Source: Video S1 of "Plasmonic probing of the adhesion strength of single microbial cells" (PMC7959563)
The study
The authors image live Sphingomonas wittichii RW1 bacteria on chemically coated gold films with label-free plasmonic interferometric imaging, and use each cell's height above the surface over time to work out how it is bound.

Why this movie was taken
It illustrates the basic measurement on one cell. Left: grey plasmonic image, with a printed clock (0.05 s in the first frame, 7.9 s in the last) and a white scale bar (length not stated for the movie; 2 µm in the related figure). There is no dye; contrast comes from the cell scattering surface plasmon waves. Middle: plot titled "Plasmonic intensity" (blue, arbitrary units). Right: plot titled "Fluctuation profile" (red, Z-position in nm), calculated from the intensity, which falls exponentially with distance from the surface (decay length 100 nm), so brighter means closer. Both time axes run 0 to 8 s. The camera recorded 106 frames per second. The surface coating and salt concentration are not stated for this movie.

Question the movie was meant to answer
How do the plasmonic image and the calculated height of a single bacterium at the surface behave over several seconds?

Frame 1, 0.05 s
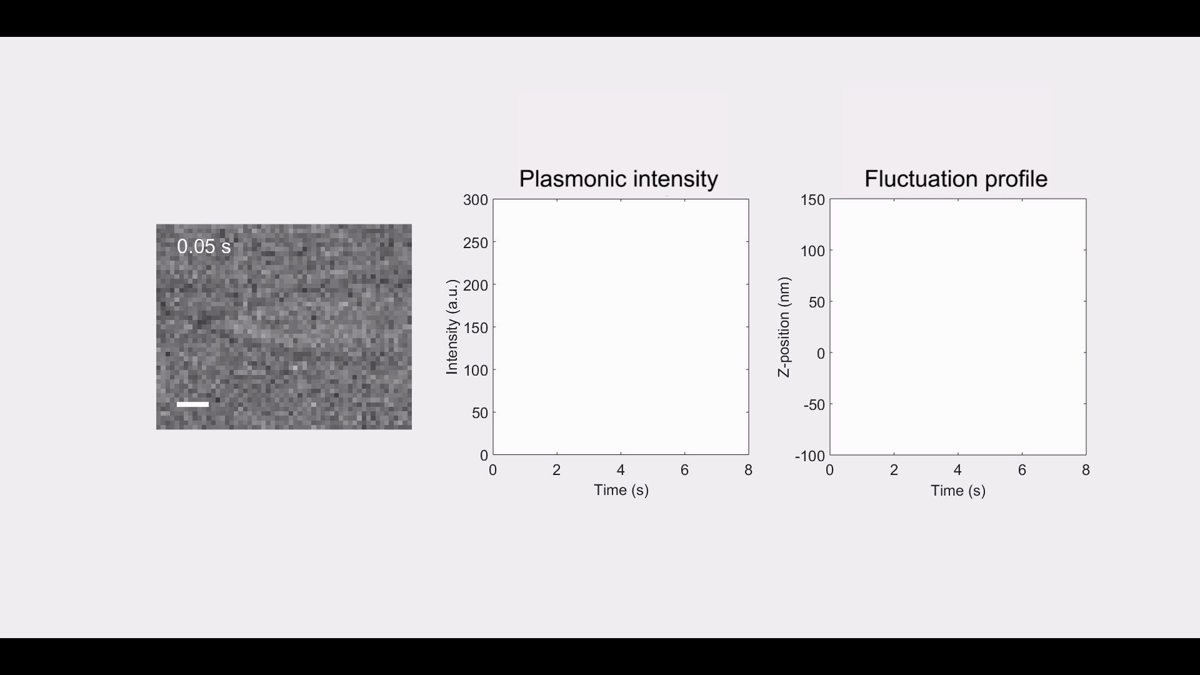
A single Sphingomonas wittichii RW1 cell, a Gram-negative soil and water bacterium, is meeting a coated gold film. Its outer membrane, which in sphingomonads carries glycosphingolipids instead of the usual lipopolysaccharide, and any extracellular polymers around it form the contact layer. In bacteria generally, van der Waals attraction and electrostatic repulsion set how near the body comes to a surface, while surface polymers or appendages can bridge the remaining gap as elastic tethers. Water molecules constantly jostle the cell, so a loosely held bacterium should wander up and down by tens of nanometres, whereas a stiffly bound one should barely move. The experiment reads those excursions without dye: the cell scatters surface plasmons more strongly the closer it sits to the gold, and its height fluctuations report how firmly it is held.

At 0.05 s the cell scatters only weakly. A faint, tail-like interference pattern spreads from one point and barely rises above the noise, so the cell is probably far out in the plasmon field, held loosely or not yet bound. One frame cannot separate these, nor exclude a weakly scattering cell. Both traces are still empty, so its height and its mobility are not yet known.

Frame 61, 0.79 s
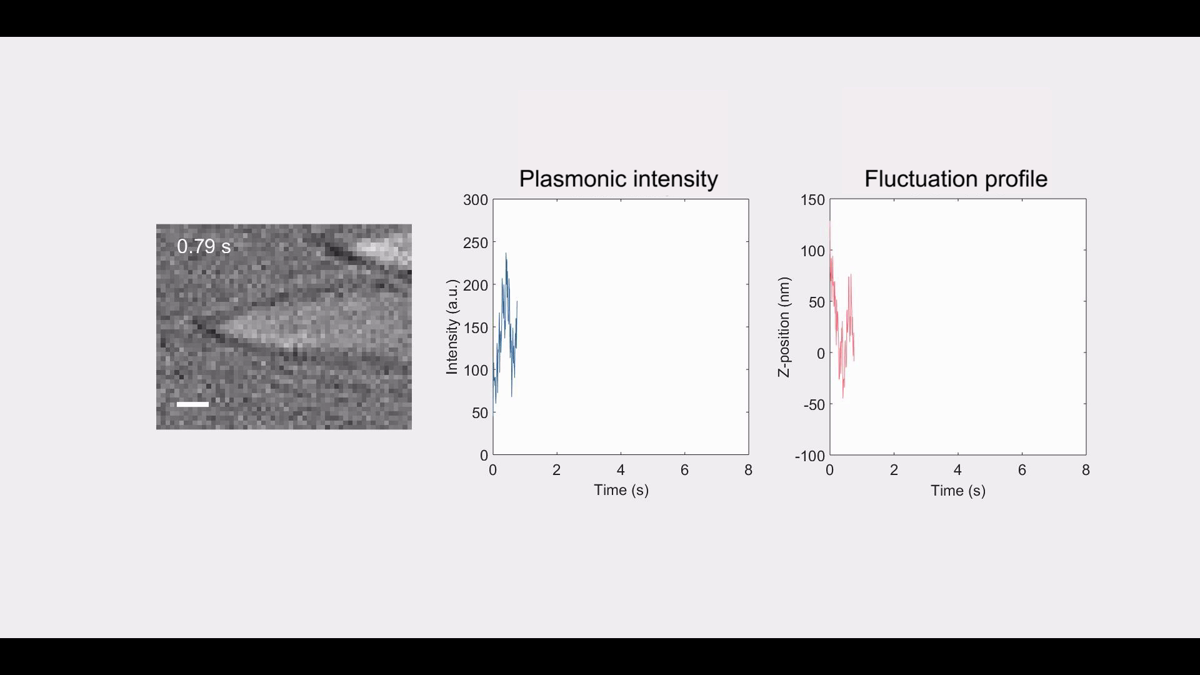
The bacterium is bobbing above the gold while staying over the same spot, as expected of a cell held by a soft tether rather than pressed flat. Its calculated height starts with a single reading near 130 nm, stays around 50-95 nm for the first 0.1 s and falls to about -45 nm by 0.4 s. It climbs back to about 75 nm near 0.6 s, then drops again to around zero. These heights are relative, so negative does not mean inside the metal. Scattering strengthens and weakens to match, ruling out the earlier idea of an inherently weak scatterer: the cell was simply far out.

The apex of its pattern barely shifts sideways, whereas an unbound bacterium would probably diffuse several hundred nanometres in this time. Thermal kicks against a flexible surface polymer or appendage probably drive the motion, though flagellar activity or a weakly trapped, untethered cell remains possible.

A second scatterer, probably another cell, appears faintly nearby at 0.51 s, fades by 0.65 s and is strong at 0.79 s, so it too may be moving relative to the surface. The main cell also dims and recovers over 0.6-0.8 s, so a shared optical change is not yet excluded.

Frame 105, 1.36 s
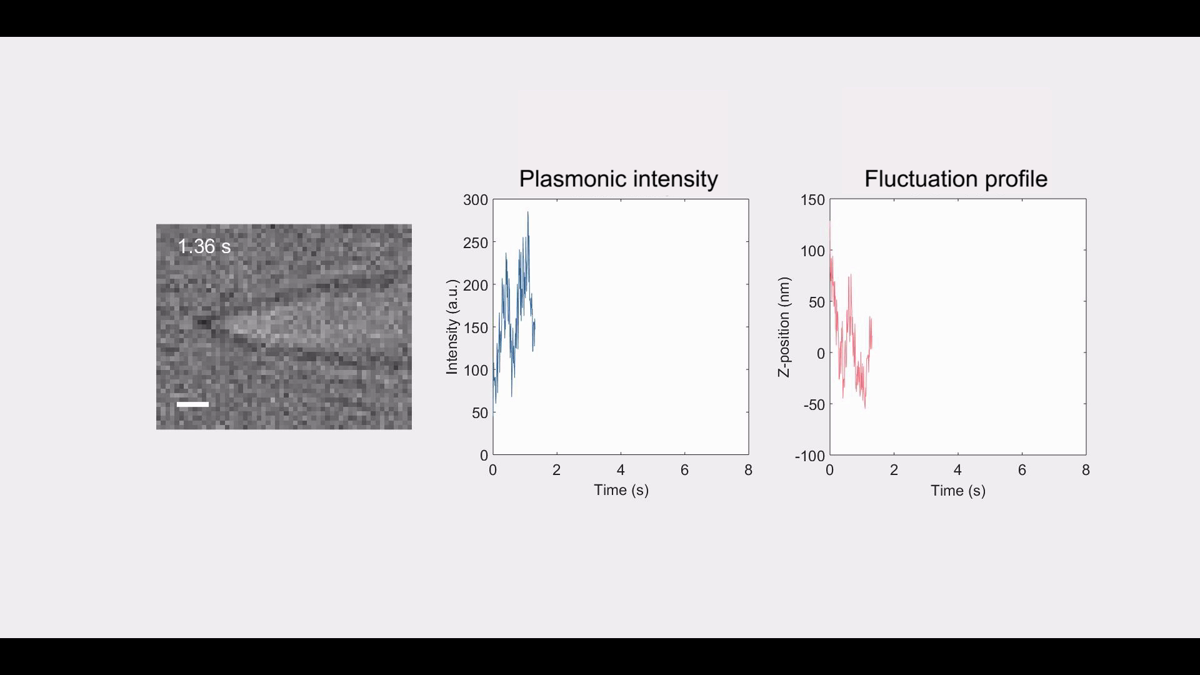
The bacterium makes a second approach to the gold and is carried outward again, so the first dip did not lead to lasting close contact. Its relative height sinks to about -55 nm near 1.1 s as its scattering peaks, then rises to roughly 35 nm by 1.3 s, while its lateral position holds. The two dips bottom out at similar depths (about -45 and -55 nm), perhaps because electrostatic repulsion or a compressed polymer layer resists closer approach, though two visits cannot establish a floor. Reversible excursions fit thermal motion on a compliant tether. Drag near the wall and from surface polymers probably slows the larger swings; some of the fast jitter may be measurement noise.

The neighbouring scatterer is strongest at 0.98 s, stays visible but much weaker from 1.03 to 1.12 s, and is gone by 1.17 s, so it has probably moved out of the plasmon field. The main cell scatters most strongly at 1.17 s, just as the neighbour disappears, so the two move independently, which argues against a shared optical drift.

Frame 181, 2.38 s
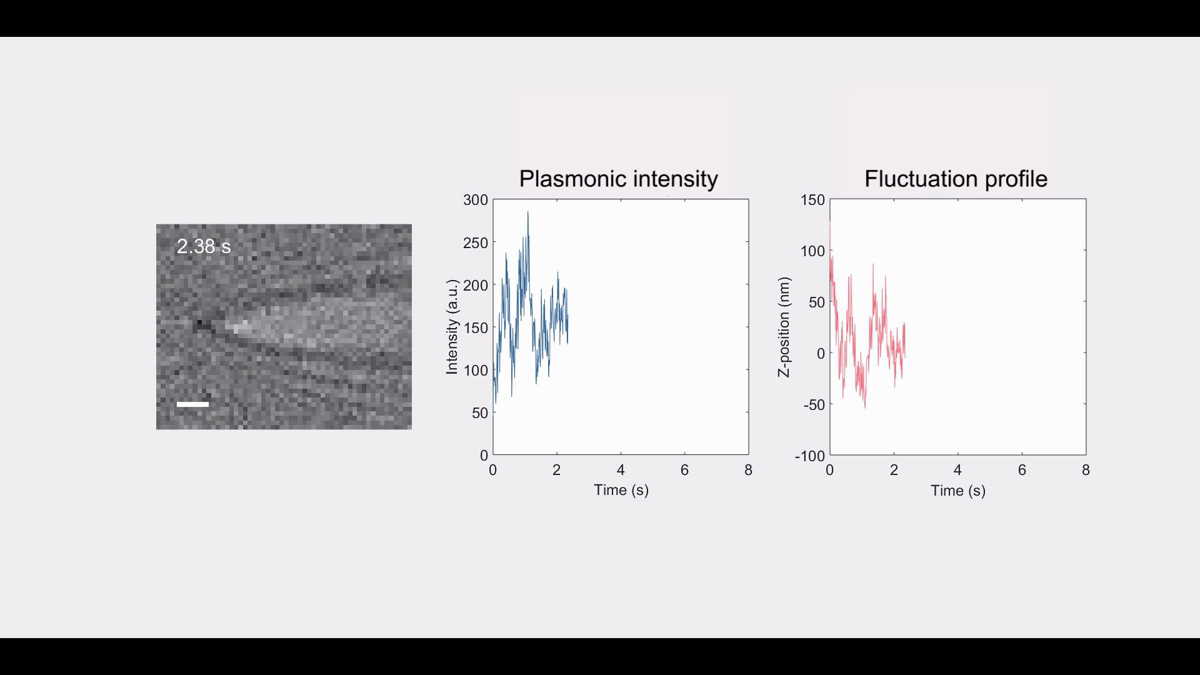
The bacterium keeps coming back from outward excursions without leaving the surface, which suggests an elastic hold. It drifts out to about 85 nm near 1.4 s, comes in at 1.6 s, reaches about 75 nm near 1.75 s, then sinks to about -30 nm by 2.05 s. Its scattering dims and recovers to match, while its lateral position holds. The outward turns resemble the 75 nm one at 0.6 s, perhaps marking where a surface polymer becomes taut.

If the motion is purely thermal, a spread of roughly 30 nm implies a spring of only a few µN/m, very soft. A cell on such a spring in water should relax within tens of milliseconds, even allowing for wall drag, yet these swings last several hundred. Polymer drag, or tether bonds forming and releasing, may slow it.

From 2.0 s the cell hovers between about -35 and 30 nm. This quieter spell is too brief to show tighter binding. The neighbouring scatterer does not clearly return.

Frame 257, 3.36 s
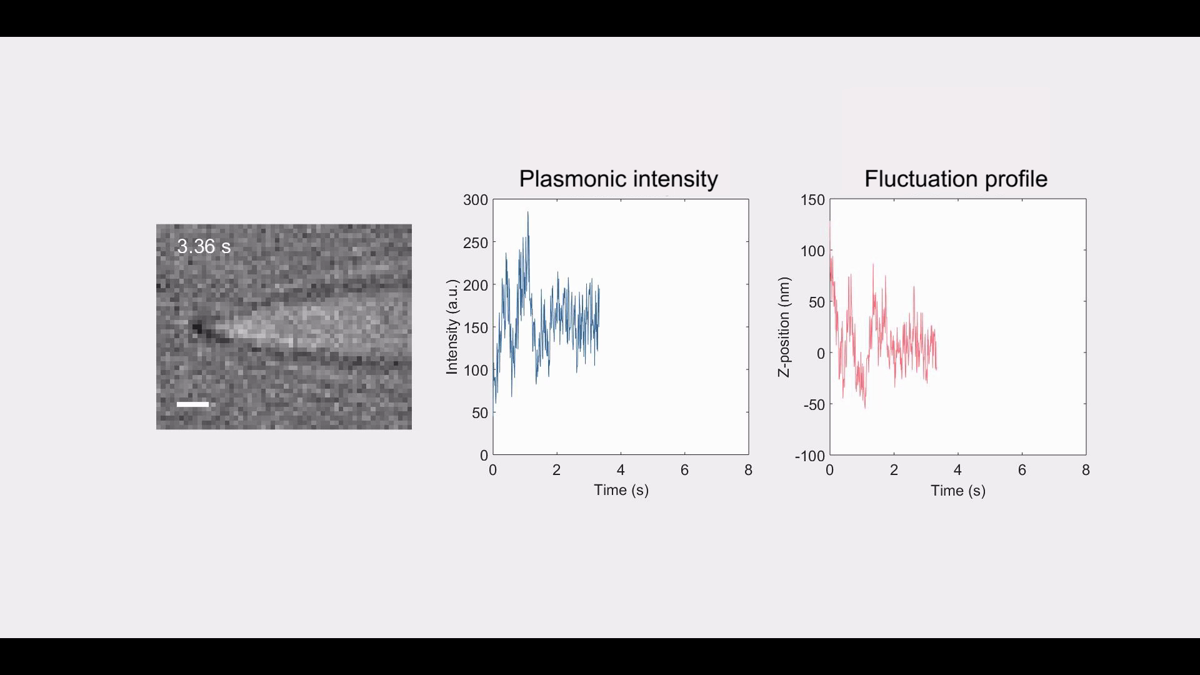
The bacterium has stopped making large, slow swings and now wanders around a nearly constant height, so its hold on the surface may have stiffened. Since 2.4 s its relative height has stayed mostly between about -30 and 45 nm, apart from a brief jump to roughly 65 nm near 2.65 s that it reversed at once. Its lateral position still holds.

The range has narrowed on both sides, and the average height has not clearly fallen, so the cell is not simply being pulled flat. An added or shortened polymer tether could restrict it this way. The rapid flicker of its scattering is poor evidence for a stiff spring, because a cell labelled as stably adhered in the study's second movie flickers about three-quarters as much; detection noise may therefore supply more than half of the variance. With that flicker reduced, the spread falls from about 24 nm in the first two seconds to about 15 nm. If this is thermal, the spring is very roughly 20 µN/m, a few times stiffer than before and of the same order as a single tether in other adhering bacteria (about 12 µN/m, PMC5491521). The slow wandering could return, so lasting tightening remains unproven.

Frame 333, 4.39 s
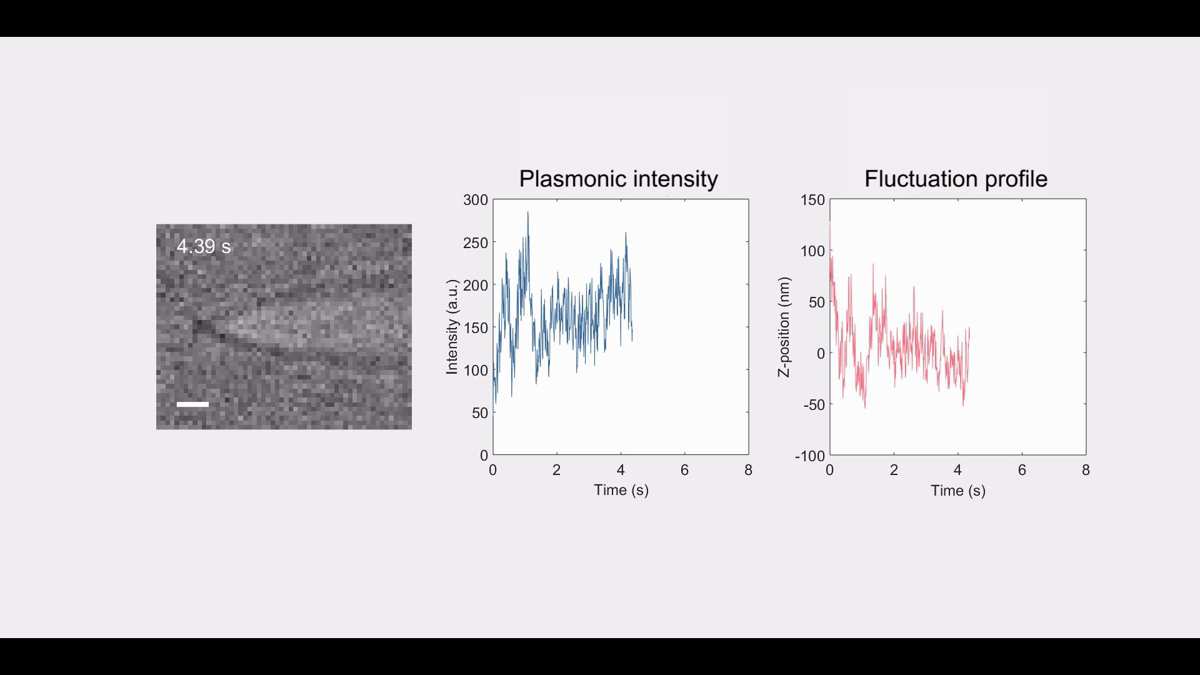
The bacterium is wandering slowly again, this time settling closer to the gold for about half a second before moving out. It swings from about -35 to 40 nm near 3.5 s, then stays mostly below zero from about 3.7 to 4.25 s, reaching about -50 nm near 4.2 s as its scattering peaks. By 4.39 s it is back near 20 nm and scattering weakly, still over the same spot. The stiffening suggested at 3.36 s therefore did not persist as a fixed mean height.

That close spell lasts far longer than the roughly 10 ms relaxation of a simple spring, so a surface polymer may have bound briefly and then released. This third deep approach again turns near -50 nm, strengthening the case for a repulsive or compressed-polymer floor. Outward moves since 2.7 s have stopped near 40-45 nm, short of the earlier 75-85 nm, so a shortened tether remains possible, though chance could also explain it.

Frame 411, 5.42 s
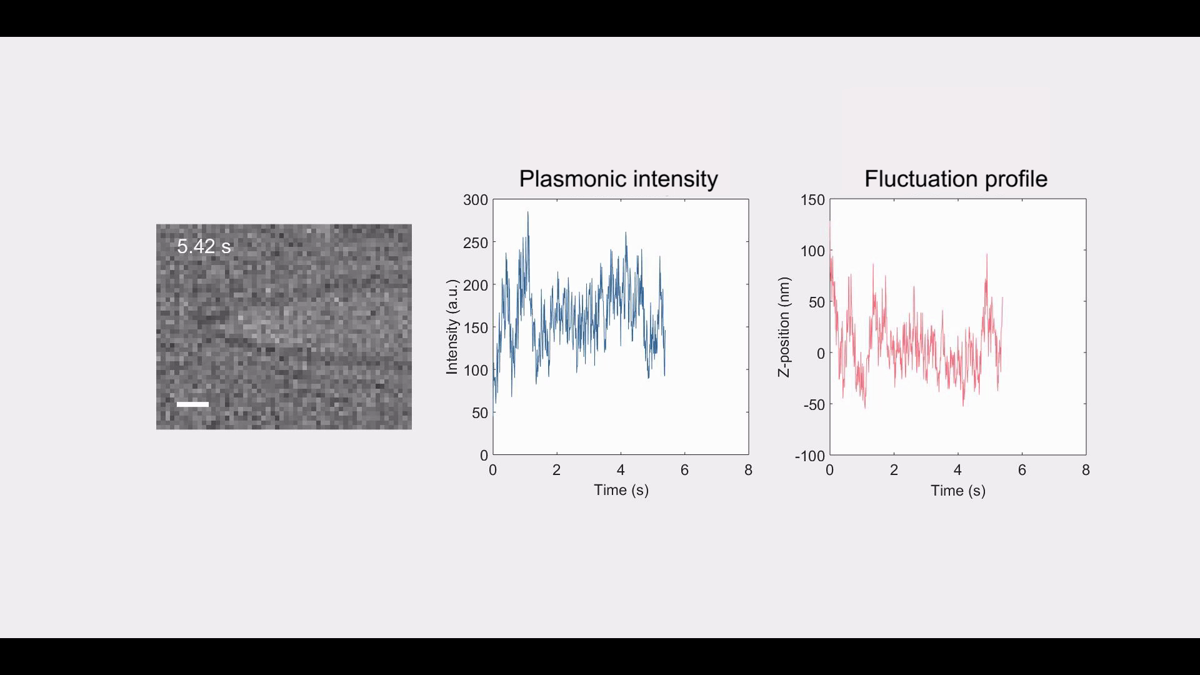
The bacterium has broken out of its restricted range, so the shortened tether suggested at 4.39 s was not a lasting constraint. It stays mostly close to the gold until about 4.7 s, scattering strongly, then moves out within roughly 0.2 s. Its calculated height briefly peaks near 95 nm and its scattering almost fades out. It returns to about -35 nm by 5.25 s, then reaches roughly 55 nm by 5.42 s, still over the same spot.

The outward peak need not be a new extreme: the plotted intensity falls only to about 90 units, which corresponds to about 60 nm, and the cell was at least as dim near 0.6 s. A short-lived surface bond may have let go, because a spring of 10-20 µN/m would seldom be stretched this far by thermal kicks. Equally, the cell may have stayed on one soft tether throughout, since the wide swings of the first two seconds already reached 75-85 nm. Wall-hindered diffusion can cover this distance in 0.2 s, so no motor is needed, though flagellar activity is not excluded.

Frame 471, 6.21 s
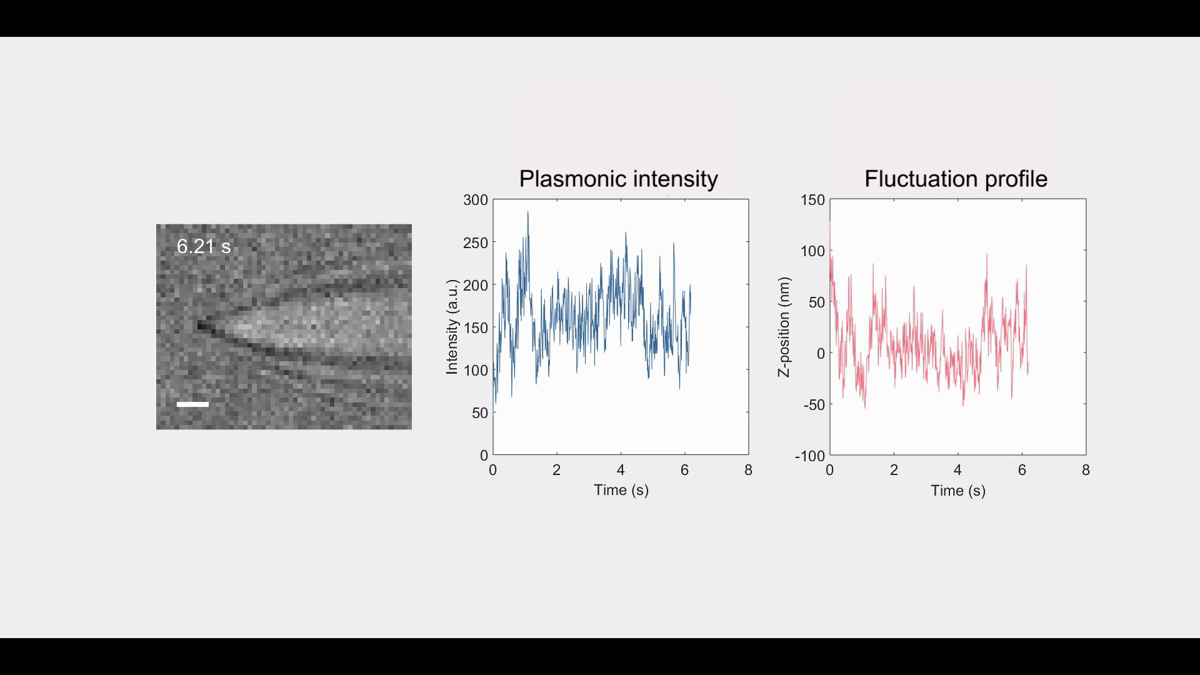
The bacterium is again ranging widely above the gold without escaping, as expected if only a soft tether now holds it. It moves from an average near 20-25 nm to about -45 nm in a brief inward jab near 5.7 s, rises to about 70 nm by 5.85 s, and swings outward again near 6.15 s before coming in to about -20 nm. That last outward peak reads about 85 nm in the height trace, but its scattering suggests nearer 55 nm. By 6.21 s the cell scatters strongly again, still over the same spot.

These limits resemble those of the first two seconds, so the hold seems to have returned to a similar softness rather than strengthening steadily. The swings now reverse within about 0.1-0.2 s, closer to the tens of milliseconds expected of a soft spring in water, so thermal jostling may suffice with less sticking to the surface. The inward turn again falls near -50 nm, in line with a repulsive or compressed-polymer floor; the cell's pattern brightens sharply at the same moment, so the jab is probably real, though its exact depth could be exaggerated by noise.

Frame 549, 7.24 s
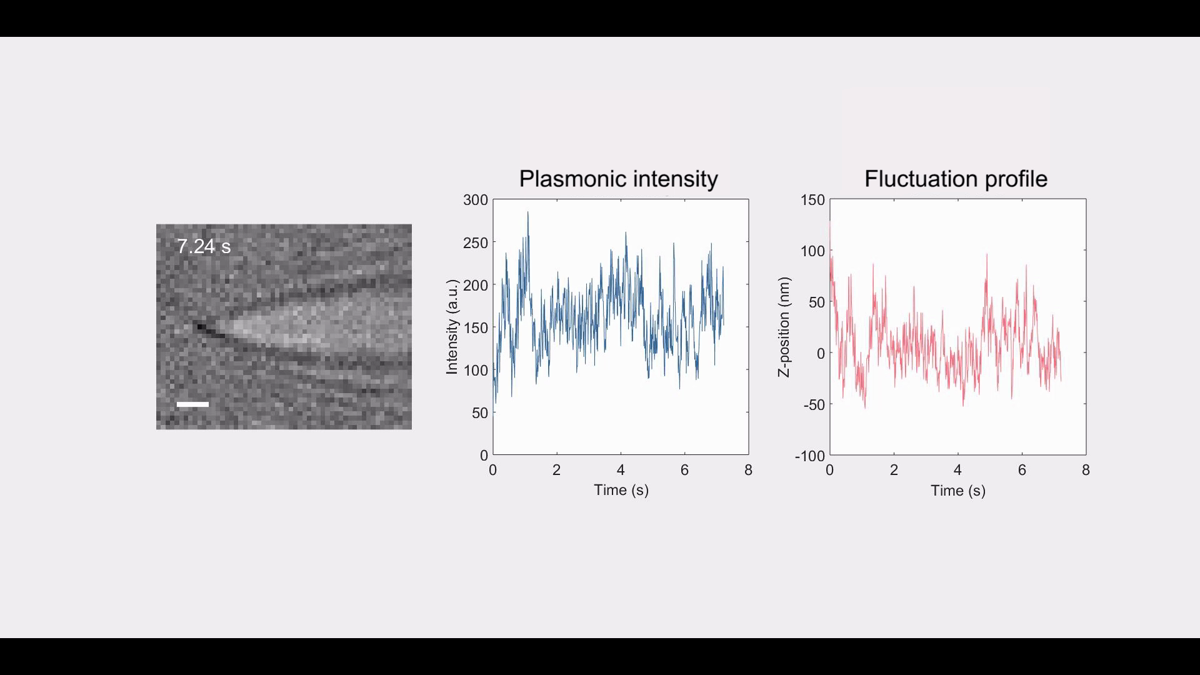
The bacterium has settled into another spell closer to the gold, perhaps because a surface polymer has re-formed a short-lived contact alongside the softer tether. It first swings outward to roughly 55 nm near 6.4 s, where its scattering falls to about 90 units, then moves in. From about 6.5 s it stays mostly between -40 and 30 nm, with a brief outward excursion and dimming near 6.95 s, and scatters strongly at 7.24 s, still over the same spot.

This resembles the close spell that ended near 4.7 s, so the cell may be switching reversibly between a loose and a closer hold rather than binding steadily tighter. It also tempers the 6.21 s suggestion of less sticking. Slow motion on one soft tether could still mimic two states, since only a couple of such spells are visible and the average height differs between spells by only a few tens of nanometres.

The fastest jitter while close is only a little larger than that of a stably adhered cell in the study's second movie, so it says little about rigidity. The slower wandering is larger than that cell's, which does suggest a compliant contact. Inward turns stop near -40 nm, compatible with the proposed repulsive or compressed-polymer floor.

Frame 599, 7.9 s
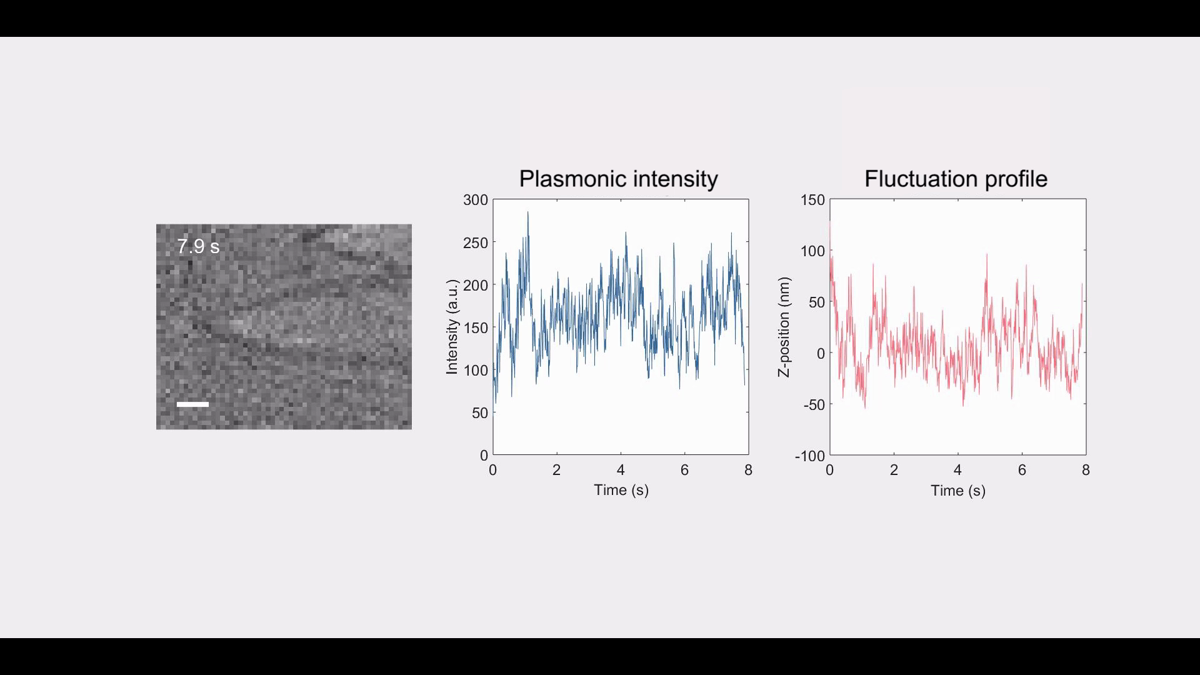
The bacterium keeps to its close range for about 1.2 s in all, then swings outward again, so a renewed contact may have let go, leaving the softer tether to set its range. Until about 7.7 s it scatters strongly apart from brief dimming, dipping to about -45 nm near 7.5 s. Between about 7.7 and 7.9 s it rises to roughly 65 nm and its scattering falls to about 80 units, still over the same spot. That inward turn again fits a repulsive or compressed-polymer floor.

This second close-then-release sequence is compatible with reversible switching, but the heights over the whole recording form one broad peak rather than two, so slow thermal motion on one tether explains them about as well. Over nearly 8 s the cell neither escapes nor binds steadily tighter, as expected of weak, reversible attachment.

A second scatterer, probably another cell, appears nearby at 7.85 s and remains at 7.9 s as the main one fades. Their opposite changes argue against shared drift. It sits nearly one scale-bar length from where the earlier neighbour was, so it is either a different cell or the same one having moved along the surface.

